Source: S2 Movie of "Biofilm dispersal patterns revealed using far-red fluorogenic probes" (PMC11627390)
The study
The authors label living Vibrio cholerae with a fluorogen-activating protein and a far-red dye, a label that does not depend on oxygen, and film undisturbed biofilms at high resolution to study how cells leave them (dispersal), in wild type and in mutants.

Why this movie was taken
It is part of the description of cell motions in wild-type biofilms (the caption gives no genotype, but the text cites it for wild type). Cells carry the protein dL5 sent to the periplasm and bound to the cell-impermeable dye MG-2P, so each cell is bright at its edge; shown in grey. The matrix is not labelled. Spinning-disc confocal, 100x objective, static culture at 30°C. Single panel, x-y view (the caption says projection; the related figure shows a single slice). A volume was taken every 10 min; the printed clock runs from 00:00 to 04:00 h. In the paper's dispersal analyses, time zero is the time of peak biofilm biomass. Scale bar 10 µm. An arrow added by the authors marks a place of interest.

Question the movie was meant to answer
How do cells in different parts of the biofilm move during the dispersal phase, and do regions differ?

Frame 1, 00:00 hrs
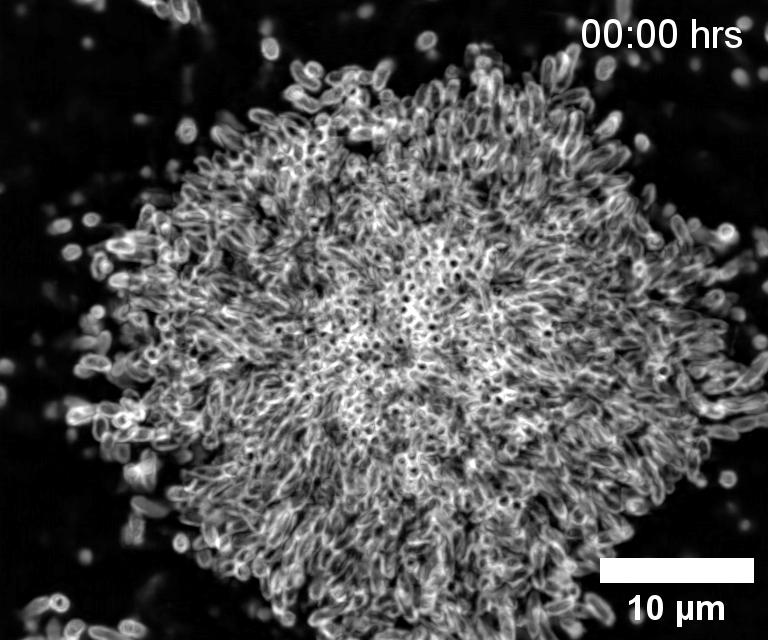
A mature Vibrio cholerae biofilm, tens of micrometres across, sits close to the switch from growth to dispersal, if this clock follows the paper's zero at peak biomass. Each cell carries dL5 with MG-2P in its periplasm, so the envelope is outlined around a dark cytoplasm and individual orientation can be read. Core cells stand roughly upright, appearing as tightly packed small rings with dark centres, while cells further out lie over and point radially, like spokes. In other work this order arises as growth under confinement and surface adhesion tips founder cells upright and pushes later ones outward, within an unseen matrix of Vibrio polysaccharide and the proteins RbmA, RbmC and Bap1.

Known work also says that starvation and quorum-sensing signals shut down matrix production, after which matrix-degrading enzymes and flagellar motility free the cells. The movie asks whether core and rim loosen and move alike.

For now the colony is essentially intact. The rim is already looser, with separate rods projecting outward and gaps between them, which probably means weaker holding there. Single cells lie just beyond it, but one frame cannot tell departed cells from neighbours that never joined. Images 10 min apart will miss fast swimming, so departures should appear as disappearances.

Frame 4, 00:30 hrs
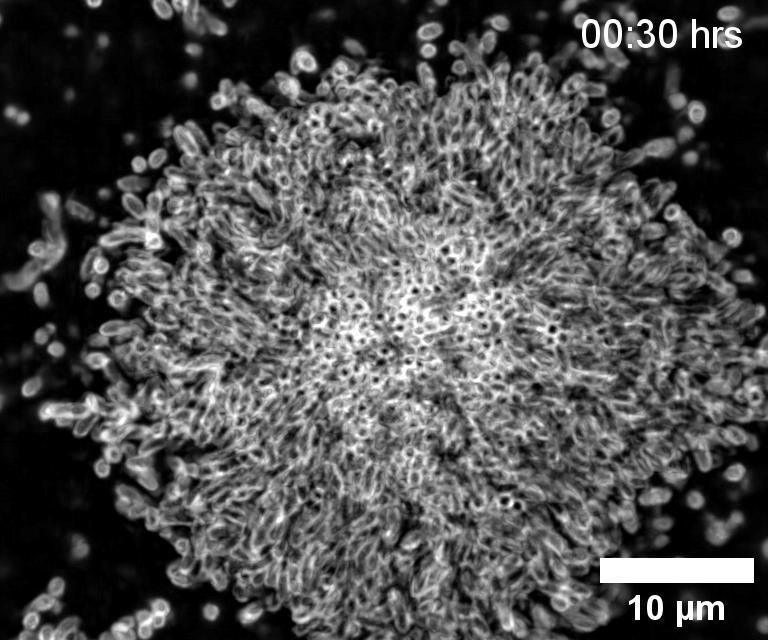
The biofilm is still swelling sideways as one body while its rim exchanges and reorients cells, so growth still outpaces any loss. Interior and outer cells move outward together from the centre, and the spread rises with distance: cells 12-16 µm out travel about 0.12 µm every 10 min, or roughly 6% more area by 00:30. That smooth pattern fits cell growth pushing a bonded, elastic sheet, probably helped by matrix swelling.

Against this slow spreading, neighbours keep their arrangement in the core and most of the interior. A pair of upright cells about 13 µm from the centre stays together and shifts by only a few tenths of a micrometre. Matrix and close packing probably still hold such cells, whereas rim cells have fewer neighbours and a free side to pivot into. Rods there change position and angle between images, and a group of long rods projecting from one flank is gone by 00:20; they may have left, swung out of the plane or folded back.

A small gap near the upper edge has narrowed as neighbours shifted into it. A blurred, bent chain appears beyond the rim; it could be loosely tethered cells moving during acquisition, or simply cells out of focus.

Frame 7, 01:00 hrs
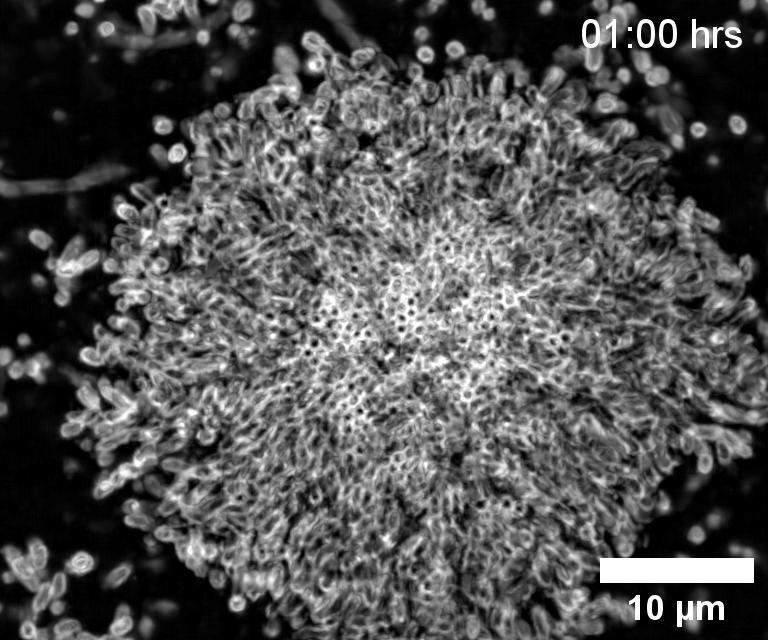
The biofilm goes on spreading outward as a body, though more slowly, while it shuffles and probably sheds cells at its margin. The sheet gains about 4% in area over this half hour against 6% in the last, and the footprint reaches its largest size, so growth is probably running down. The pair of upright cells can still be recognised, so neighbours in much of the interior keep their contacts as they are carried along.

One interior region behaves differently. On the upper-left flank, 9-10 µm from the centre, rods form a small whorl at 00:40 that is gone by 00:50, and the local pattern changes far more per image than at the same depth elsewhere. Cells there probably have weaker matrix, or less ordered packing that lets them pivot.

On the flank with the loosest rods, protruding cells take new positions and angles in every image, and a small cluster now lies just outside with a gap to the colony; it may have broken off or gathered from nearby cells.

Long, outline-free streaks beyond the rim change place between images. They fit swimming cells smeared during acquisition better than the tethered chain I suggested, although drifting filaments remain possible. Where these swimmers came from is not shown.

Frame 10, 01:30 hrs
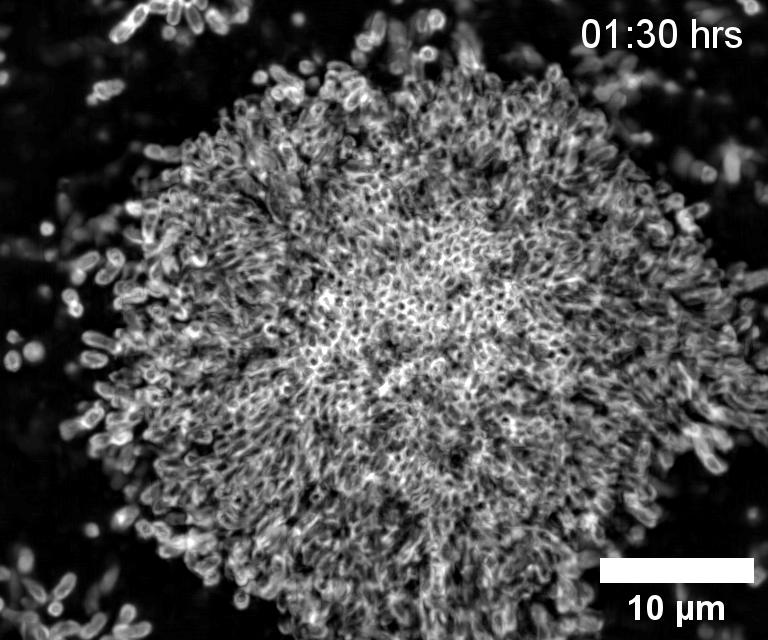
The biofilm is passing its largest extent: cells inside still creep outward, but the rim no longer advances with them, so cells are probably being lost at the edge. Interior cells spread by only about 2% in area over this half hour, while the footprint falls by about 3% from 01:00. The edge opposite the loosest flank draws in by less than a micrometre; cells tilting or sinking inward could contribute. On the loosest flank, the cluster outside the rim did not stay together: blurred cells passed through its place and separate rods now lie there, so it was probably a transient, weakly held group.

Farther in, two landmarks persist. A bright spot among the upright core cells stays within about a cell width, and a narrow cleft lined by long rods remains in the outer interior of the upper-left flank. The core thus keeps its neighbours best and the rim worst, probably because matrix and crowding still restrain inner cells. Depth is not the whole story, though: around that cleft cells keep rearranging, while cells just as deep on other sides hold their pattern. The matrix is unlabelled, so its breakdown cannot be seen directly.

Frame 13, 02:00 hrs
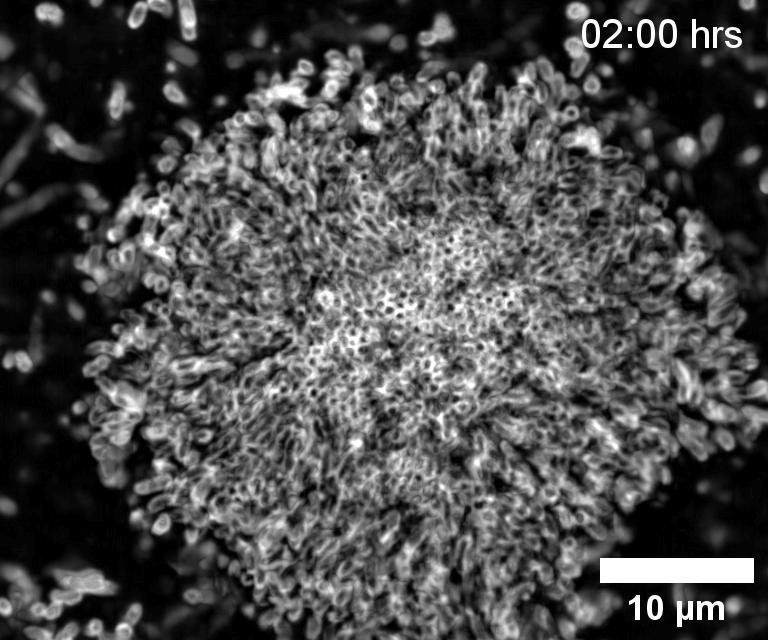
The biofilm is now coming apart several cell layers deep at its periphery, while outward spreading of the interior has nearly stopped and the upright core barely moves. The slowing from over 2% in area per 10 min to about 0.2% suggests that growth, or matrix swelling, no longer pushes cells apart.

On the loosest flank, the cells that sat just inside the rim separate into small groups, and by 02:00 a notch cuts into the colony between them. A shallow cleft there has also lost its lining of aligned rods. Near the upper edge, a pocket that has been present since 00:00 and had narrowed to about 1 µm² reopens to about 2 µm² by 01:40 and stays near that size. Its neighbours probably left or shifted aside, but a standing gap may simply mark a place where packing was always poor.

The margin has drawn in by about one cell length in places although inner cells have not moved inward, which suggests net loss at the edge. More smeared streaks lie beyond the loose flank, consistent with swimmers, though their origin is unseen.

In the core, the bright landmark stays within a fraction of a cell width and the packed upright cells persist, so the contrast between regions is sharpening.

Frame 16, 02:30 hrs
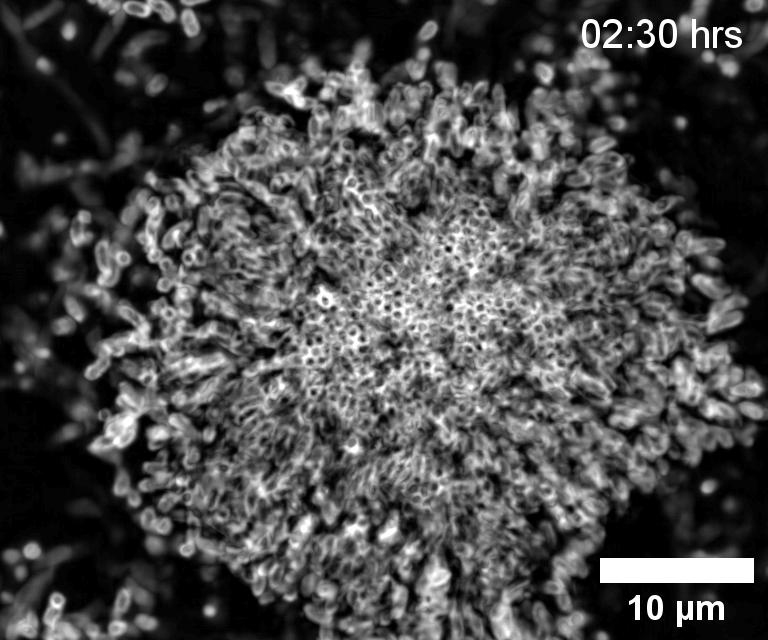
The biofilm has stopped spreading and its rim is turning into a fringe of barely connected cells, as loosening moves inward unevenly. Interior cells now show almost no net outward or inward motion, the turning point between growth and dispersal in this slice. On the loosest flank, the notch of 02:00 is partly refilled by 02:20, so it was not a lasting cut. By 02:30 the same area has opened into separate rods and short strings, with wide gaps between them and the main colony. Just inside, cells have come to lie in a curved swirl rather than like spokes, which suggests they now have room to rotate and realign with neighbours.

The restless upper-left interior begins to split: by 02:20 a dark gap opens 9-10 µm from the centre, between these swirling rods and the ordered patch beside the core. New gaps also open along the upper margin, and the lower-right edge draws in further, consistent with net loss.

Both bright landmarks and the packed upright core stay put. However, a slit opens within about 2 µm of the upper landmark by 02:20 and persists, so loosening may be reaching the core's border. Patchy matrix weakening probably explains this, though neighbours departing out of plane could also leave such gaps.

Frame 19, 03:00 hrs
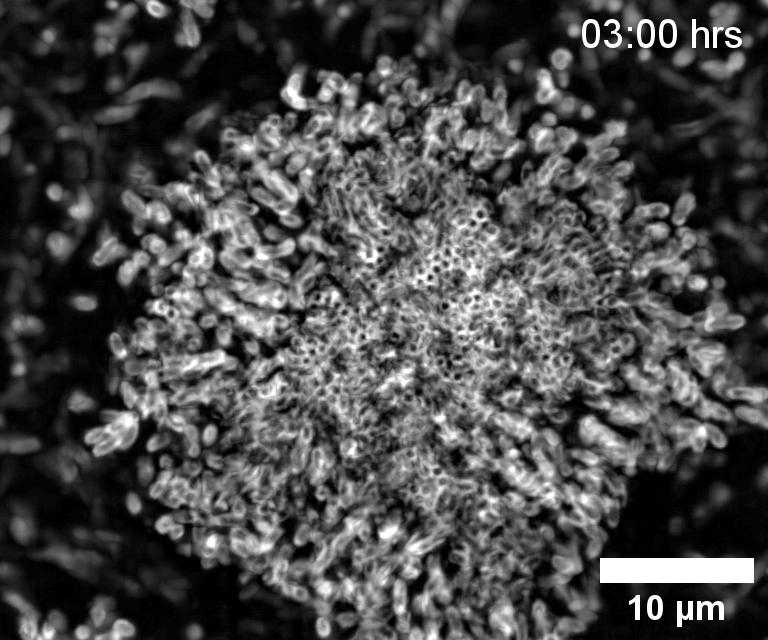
The biofilm has reversed: cells that crept outward for two hours now move inward, while gaps spread through the outer zone on every side. The inward shift is small, about 1.4% in area over this half hour, but coherent. It is probably a relaxation as growth pressure or matrix swelling is lost and departing cells leave room; the colony sinking or tilting through the slice could add to it.

On the upper-left flank the stringy fringe is largely gone by 02:40, as its cells left or rejoined the edge. The swirl behind it then breaks up, and by 03:00 individual rods lie there with dark gaps between them, so it was only a passing arrangement. Gaps between radial rods widen on the opposite flank too, and open space in the ring 8-16 µm from the centre has risen from about 3% at the start to about 12%. Loss of cells above or below the plane would look similar.

The core still holds upright cells and the lower landmark, but it is no longer still. Between 02:40 and 02:50 part of its ring pattern is replaced and the upper landmark loses its brightness, while rods farther out keep their arrangement; core cells probably tilted or slipped locally. Streaks consistent with swimmers become more abundant outside; their origin remains unseen.

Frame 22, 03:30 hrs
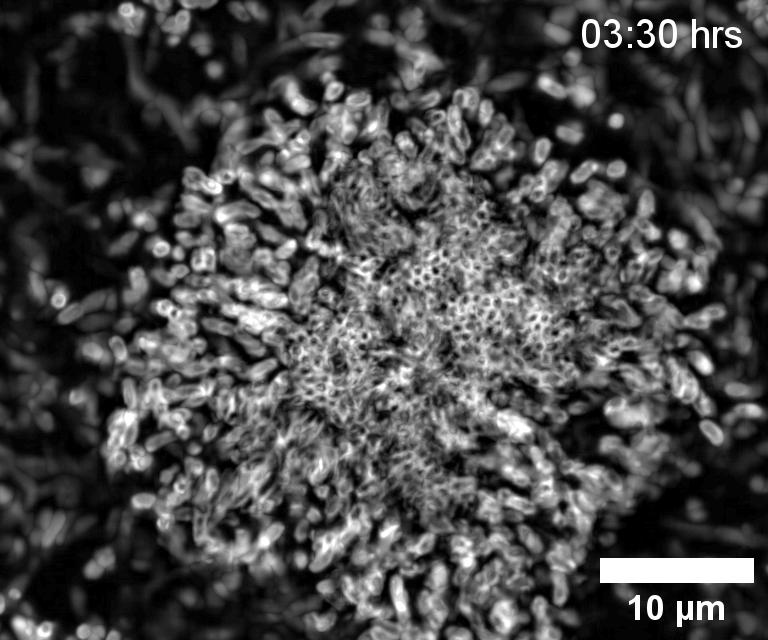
The biofilm is now visibly losing its outer layer and drawing in, while the upright core remains a packed, ordered island inside it. Remaining cells creep inward by about 0.05 µm every 10 min at the outer zone, far less than the edge retreats, so the shrinking footprint, about a fifth below its largest extent by 03:30, must come mostly from cells leaving or shifting out of the plane. On the upper-left flank the dense edge draws in unevenly by about 1-2 µm, leaving separate and partly out-of-focus cells where the rim had been. The upper margin also retreats in places, and the lower-left rim thins into individual rods with wide gaps.

Loosening does not free every rim cell. A bundle of rods on the left edge persists throughout, but swings from pointing outward to lying along the rim, which suggests residual matrix holds it as a unit on a flexible tether.

Ring-like cells keep their packing in the core, notably just above its centre. Lower down, rings give way to tilted outlines by 03:30, so the core's border is probably reorienting as outer neighbours loosen. On the core's upper-left border, dark space widens round a few upright cells.

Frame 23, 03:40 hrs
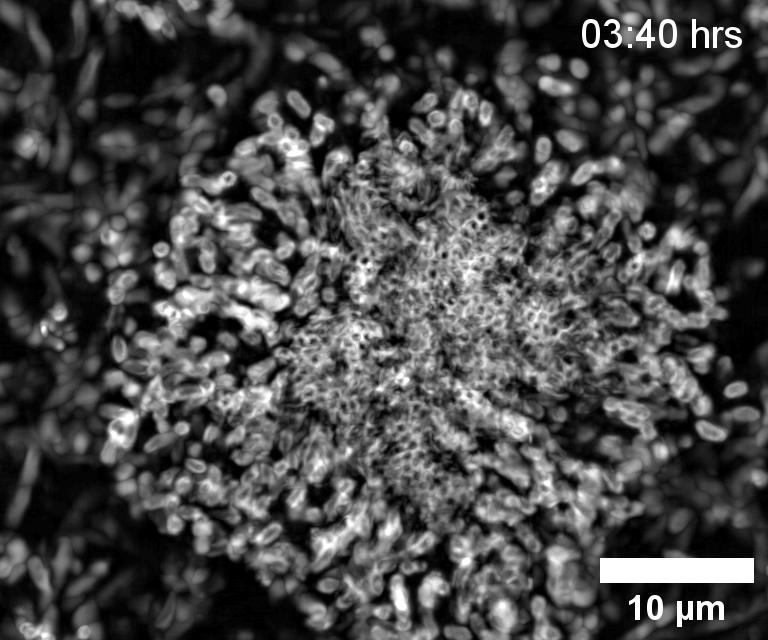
The outer biofilm is hollowing out between cell groups, rather than simply shrinking inward. On the upper-left flank, rods lying between the radial strands disappear or shift, leaving dark pockets several micrometres inside the rim. A bright radial bundle beside one pocket keeps its place and orientation. Another pocket opens inside the right margin, ringed by cells. Residual matrix probably holds some groups together while neighbours leave, though movement out of plane could also empty these spaces.

Retention varies even cell by cell: one upright cell just outside the upper-left rim hardly moves as adjacent rods change, and another stands alone at the core's upper-left border, with dark space around it. Beyond the rim, a loose group of blurred, rounded profiles appears, either recently freed cells or swimmers gathering.

The core remains densely packed, but its pattern changes more in these 10 min than in any earlier step. Rings above its centre become less distinct while ring-like outlines are clear again lower down. Many outer rods keep their arrangement over the same step, so a focus change of the whole field is a poor explanation; core cells have probably tilted or slipped in height as support around them is lost.

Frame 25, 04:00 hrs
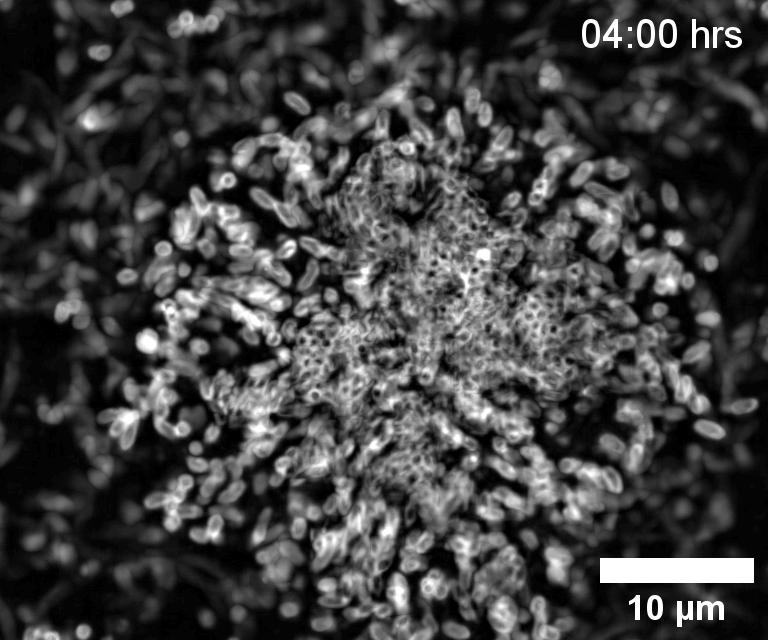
The biofilm is still losing its outer tissue in patches, leaving a compact core ringed by separated strands and single cells. The lower-left rim draws in by about 1-2 µm and breaks into small clumps with gaps between them, and the space between core and rim on the lower-right flank empties of most of its rods. Probably cells leave from within as well as from the edge, though tilting out of plane could contribute. What remains continues to draw slowly inward.

Residual matrix probably explains the survivors: the upper-left radial bundle, the upright cell beside it and the left-edge bundle all persist, the last splaying outward again. The rounded profiles outside the upper-left rim have gone by 03:50, so they were a passing group.

Upright rings remain clear on both sides of the core. Two intensely bright, filled profiles stand out at 04:00, one in the core and one at the rim that was already bright at 03:50; damaged envelopes are one possible cause, untested here. Over four hours the colony first spread outward, halted and then drew in, while rim cells exchanged, turned and disappeared and the core stayed packed but rearranged locally. This biofilm disperses unevenly from outside inward and is incomplete at the end.

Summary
A *Vibrio cholerae* biofilm is a cell community held together by secreted matrix. Here dL5 with MG-2P outlines each cell's envelope, showing upright cells packed in the core and radial rods around them. In other work, signalling ends matrix production, then LapG and RbmB loosen the matrix and motile, turning cells escape [PMC7768729]. None of those steps is labelled here.

From 00:00 the colony, about 43 µm across, spread outward as one body while rim cells exchanged and turned. Spreading slowed from over 2% in area per 10 min to nothing by 02:00-02:30, about 14% in all. The footprint had already peaked near 01:00, so rim cells were probably being lost while the interior still expanded. From 02:30 the remaining cells moved inward, by about 5% in area by 04:00, as gaps opened on all sides and the rim became separate rods and strings. After 03:30 pockets opened inside the rim. At 04:00 a packed core of roughly 16-20 µm remained, ringed by loose strands and single cells. Streaks and blurred cells became abundant outside, probably including dispersed cells, though their origin was not tracked.

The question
The regions differ. Rim cells shifted, turned and disappeared from the first half hour. Most interior cells moved slowly and together, outward and then inward, keeping their neighbours. On the upper-left flank, near the place the authors' arrow marks 9-10 µm from the centre, cells rearranged in small whorls for the first two hours while cells equally deep elsewhere held their pattern; a gap opened there at 02:20 and widened. Core cells stayed packed, but their pattern changed abruptly at 02:40-02:50 and 03:30-03:40.

The movie answers clearly that motion differs with depth and with side, and that slow expansion gives way to inward motion as loosening spreads: compare 00:00, 02:20, 03:00 and 04:00. It answers only partly how single cells move. At 10 min intervals, individual paths and fast exits are missed, and tilting or sinking can mimic departure or inward motion. It does not show why the regions differ. In the authors' companion wild-type movie a thinned residual core is still present at 14 h.

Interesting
1. Outward motion halts and reverses across the colony. The companion wild-type movie does the same, reversing at about 02:10, and the single ΔcheY, ΔlapG and ΔrbmB movies also expand and then draw in. So inward motion need not require RbmB, LapG or CheY. Loss of growth pressure or of osmotic matrix swelling could explain it. I am fairly sure of the motion in this slice, not of the cause. Tracking cells in full volumes with VPS stained would test it.

2. Retention is patchy within the rim. A radial bundle persisted from at least 03:30 to 04:00 and a left-edge bundle for most of the movie while neighbours disappeared, and the left-edge bundle swung as a unit. Local residual matrix or cell-cell links could explain this. I am fairly sure of the persistence, not of the cause. Staining VPS and RbmA, or imaging matrix mutants, would test it.

3. Two intensely bright, filled profiles stand out at 04:00, one in the core and one at the rim. They are not the first: one among lower-left rods at 02:10-02:20 was no longer recognisable by 02:40. They could be damaged or dying cells whose envelopes changed, or cells seen end-on. I am sure only that they outshine neighbours in the same image. A membrane-integrity dye and full z-stacks would distinguish these.

